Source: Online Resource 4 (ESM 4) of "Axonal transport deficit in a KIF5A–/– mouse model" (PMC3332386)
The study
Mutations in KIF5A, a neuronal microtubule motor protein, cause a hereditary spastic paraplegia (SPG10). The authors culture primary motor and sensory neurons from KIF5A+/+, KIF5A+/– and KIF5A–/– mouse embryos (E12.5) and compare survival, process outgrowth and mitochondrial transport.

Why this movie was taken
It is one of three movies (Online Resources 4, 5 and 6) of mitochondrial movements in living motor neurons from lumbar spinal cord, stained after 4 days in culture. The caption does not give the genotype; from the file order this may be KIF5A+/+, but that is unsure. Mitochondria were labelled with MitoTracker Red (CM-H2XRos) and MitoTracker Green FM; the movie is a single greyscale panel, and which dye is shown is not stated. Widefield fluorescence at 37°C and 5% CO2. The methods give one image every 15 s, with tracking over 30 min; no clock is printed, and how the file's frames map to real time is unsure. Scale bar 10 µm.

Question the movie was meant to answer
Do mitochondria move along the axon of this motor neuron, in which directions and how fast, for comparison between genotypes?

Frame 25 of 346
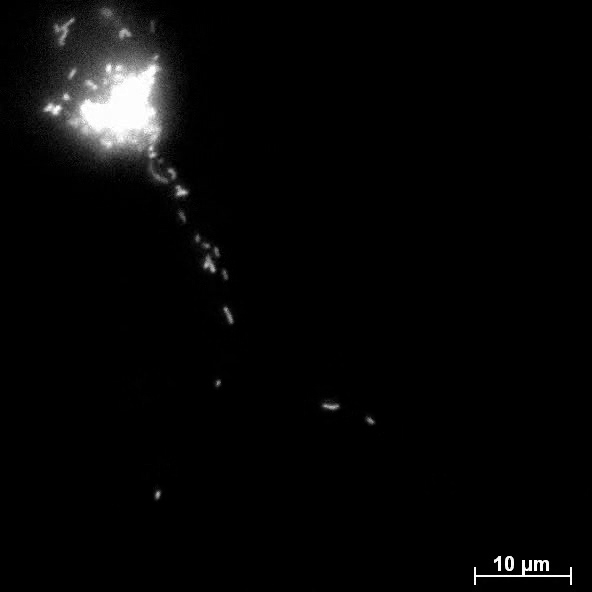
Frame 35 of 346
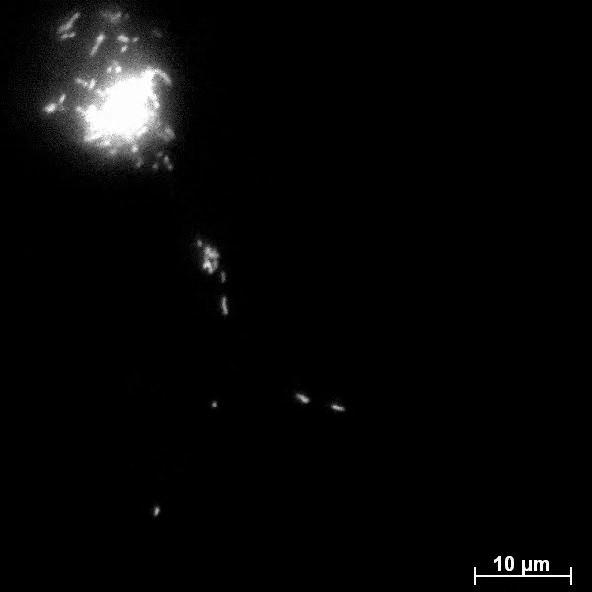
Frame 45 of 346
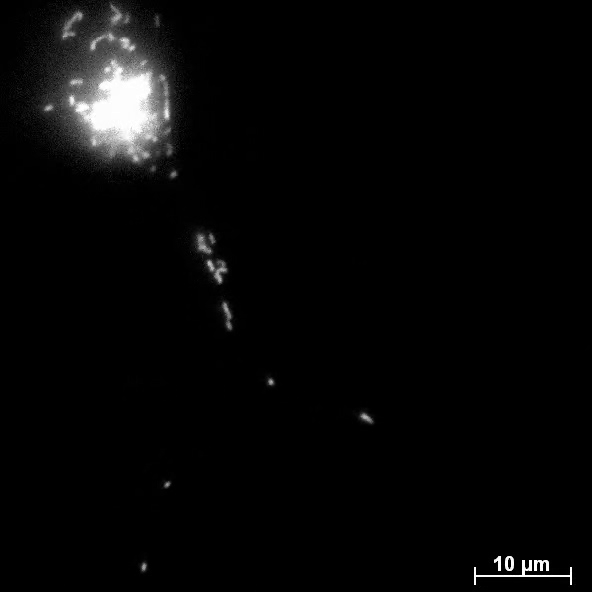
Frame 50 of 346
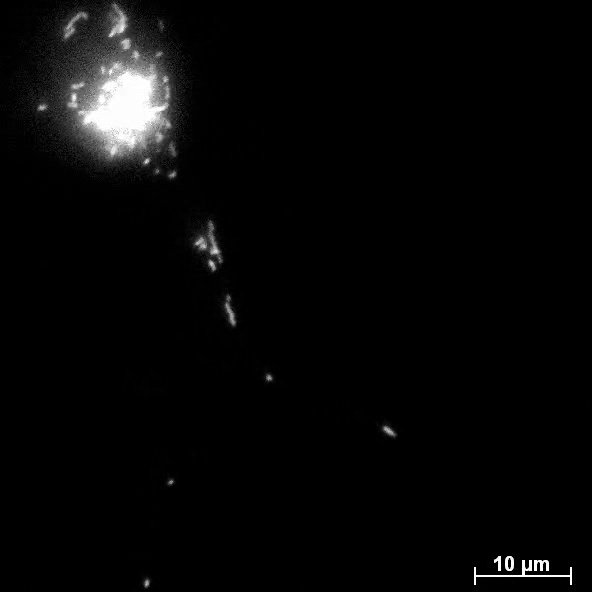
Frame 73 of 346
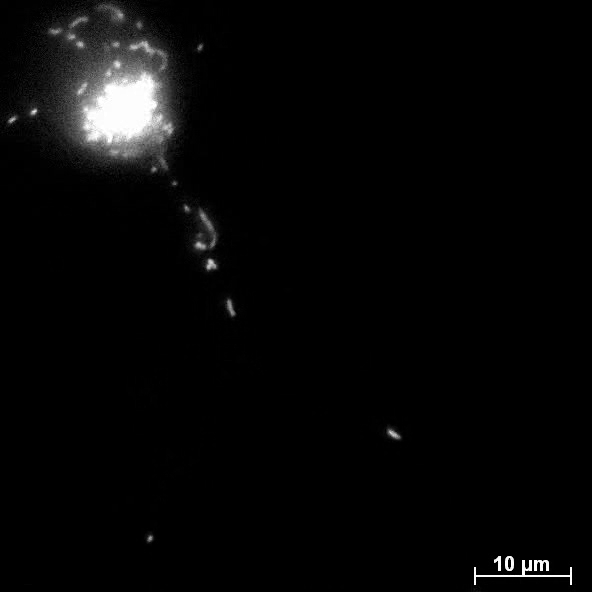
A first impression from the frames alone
Mitochondria stop repeatedly at the same few spots along the branches, including after leaving and returning. Seen, by my reading of the contact sheets: in one branch the dot parks at one spot in about frames 138-169, moves about 3 µm inward and holds through about 184-285, then moves outward and stops again at the earlier spot in 314-324, within roughly 0.5 µm. The inner spot was also occupied at frames 25-30. In the other branch the outer rod sits at one spot in about 50-146, and at a second about 1-2 µm farther out in 157-169. After its inward excursion it pauses at the first again (197-203), then the second (212-236). Different organelles later appear at these spots: the follower at the second (frame 260) and the third load near the first (frame 285). The notes attribute pausing to each organelle; this suggests the process also has fixed stopping places. Inference: these could be microtubule ends or gaps, local anchors, ER contacts, nascent branch sites, adhesions or local calcium/ATP-demand sites. Established: anchors such as syntaphilin and calcium-sensitive Miro can stop mitochondria locally.

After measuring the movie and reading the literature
Do mitochondria reuse the same resting spots?
Two mitochondria in one mouse motor neuron each left a resting place and later stopped again within about half a micrometre of it, but five other mitochondria passed these places without a detectable stop, and so few stops were filmed that chance could explain the returns.

The decisive tests first. Pause positions do not cluster beyond chance (p=0.06-0.50 across three distances and two null models), the other two movies could not be scored, and no marker shows what lies at the spots.

Mitochondria in nerve processes run, stop and reverse. The question is whether stops belong to the organelle or to places along the process. The movie has 72 distinct images, about 18 minutes at the stated 15 s interval. I straightened both distal branches and tracked each body.

Seen: two organelles return. In the left branch a dot rested at 19.26 µm from the fork, moved inward, stayed still at 16.34 µm for 24 images, then moved out and rested at 19.38 µm. In the right branch a rod rested at 17.60 and 19.18 µm, made an excursion both ways, and rested at 17.15 and 19.30 µm. In two dimensions the returns are 0.08, 0.46 and 0.32 µm apart. Soma and trunk did not shift with them.

Not seen: different organelles stopping there. Five others made ten passages, none with three or more images at a spot. The follower and third load named by the reader were in transit. The early body at the inner left spot was 0.4-0.7 µm away for two images. One measurement leans the other way: passers in the right branch were imaged near the spots five times against 2.4 expected, p=0.11.

After its first stop at a spot, the same organelle's later visits ended in a stop 3 of 7 times. This hints at organelle-specific holding, but the passers were mostly in long runs, so the comparison is confounded, and two organelles are too few. Planted fixed sites were detected in only 60% of simulations with this many pauses. The data neither show nor exclude fixed sites.

The long left stay lies near the branch's sharpest bend and ends with a 0.8 µm sideways step; the other three spots are on nearly straight stretches. Any link to a stub, swelling, anchor or microtubule end is untested.

The source paper reports velocities only. Preferred pausing foci for axonal mitochondria were already shown with 16 organelles on one stretch in zebrafish (PMC6579510), and vesicle precursors pause at microtubule ends in C. elegans (PMC7873188).

Verdict, for these two organelles in one neuron: the returns are real positions; shared stopping places are not shown; the cause cannot be told. Confined back-and-forth movement is the simplest account, about 55%. The general idea is known, so interest is low.

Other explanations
1. Fixed local stopping places open to any mitochondrion (about 20%). For: close returns; right-branch passer occupancy 5 against 2.37 expected (p=0.109); precedent in zebrafish (PMC6579510). Against: 0 of 10 passages by five other organelles ended in a stop; the dot crossed its own spots. Stops shorter than about 30-45 s would be missed.

2. Organelle-specific holding: one mitochondrion re-engages the same anchor or track, others ignore it (about 20%). For: own later visits stop 3 of 7, others 0 of 10. Against: two organelles only; the passers were mostly in long runs, so their motile state differs and the comparison is confounded; chance not excluded; no marker.

3. Shape of the process, such as a bend, swelling or branch stub (about 5% as the general cause). For: the 16.3 µm stay is near the sharpest left bend (23 degrees at 17.1 µm), off axis, and ends with a 0.8 µm sideways step. Against: the other three spots are on nearly straight stretches (0-4 degrees).

4. Drift, repeated frames or focus: rejected.

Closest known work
Nearest, PMC6579510 (opened): zebrafish sensory axons in vivo. Sixteen mitochondria on one stretch were used to test for preferred pausing sites; distinct slow foci appeared, many at stationary mitochondria, others on free track, attributed to cytoskeleton, calcium or substrate. Same: stopping places may belong to the process. Differs: many organelles and fast sampling there; here single organelles return, in cultured mouse motor neurons at 15 s. Left as possibly new: return of one mitochondrion to its own earlier stops; not established here.

PMC7873188 (opened by passages): synaptic vesicle precursors pause at microtubule ends in C. elegans. Different cargo.

PMC4749546 (abstract only): dendritic mitochondria settle at synapses and branch points.

PMC4705540 (abstract only): stationary and moving axonal mitochondria are distributed differently in fly neurons.

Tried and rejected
Stage drift for the shared jump at frames 183-184: rejected. Held frames inflating pauses: removed. Step-length test for slowing of passers: biased, dropped, replaced by the random-position occupancy test, which was not significant but leaned toward sites in the right branch. Bends as common cause: one site only. Clustering test: not significant at three distances; power modest, and false alarms rise to 76% with 20 pauses per organelle, so it would need redesign. Tests that cannot be run: repeat in the other movies, and markers for microtubule ends, ER, calcium or anchors. A check failed with a script error and was rerun as a check.

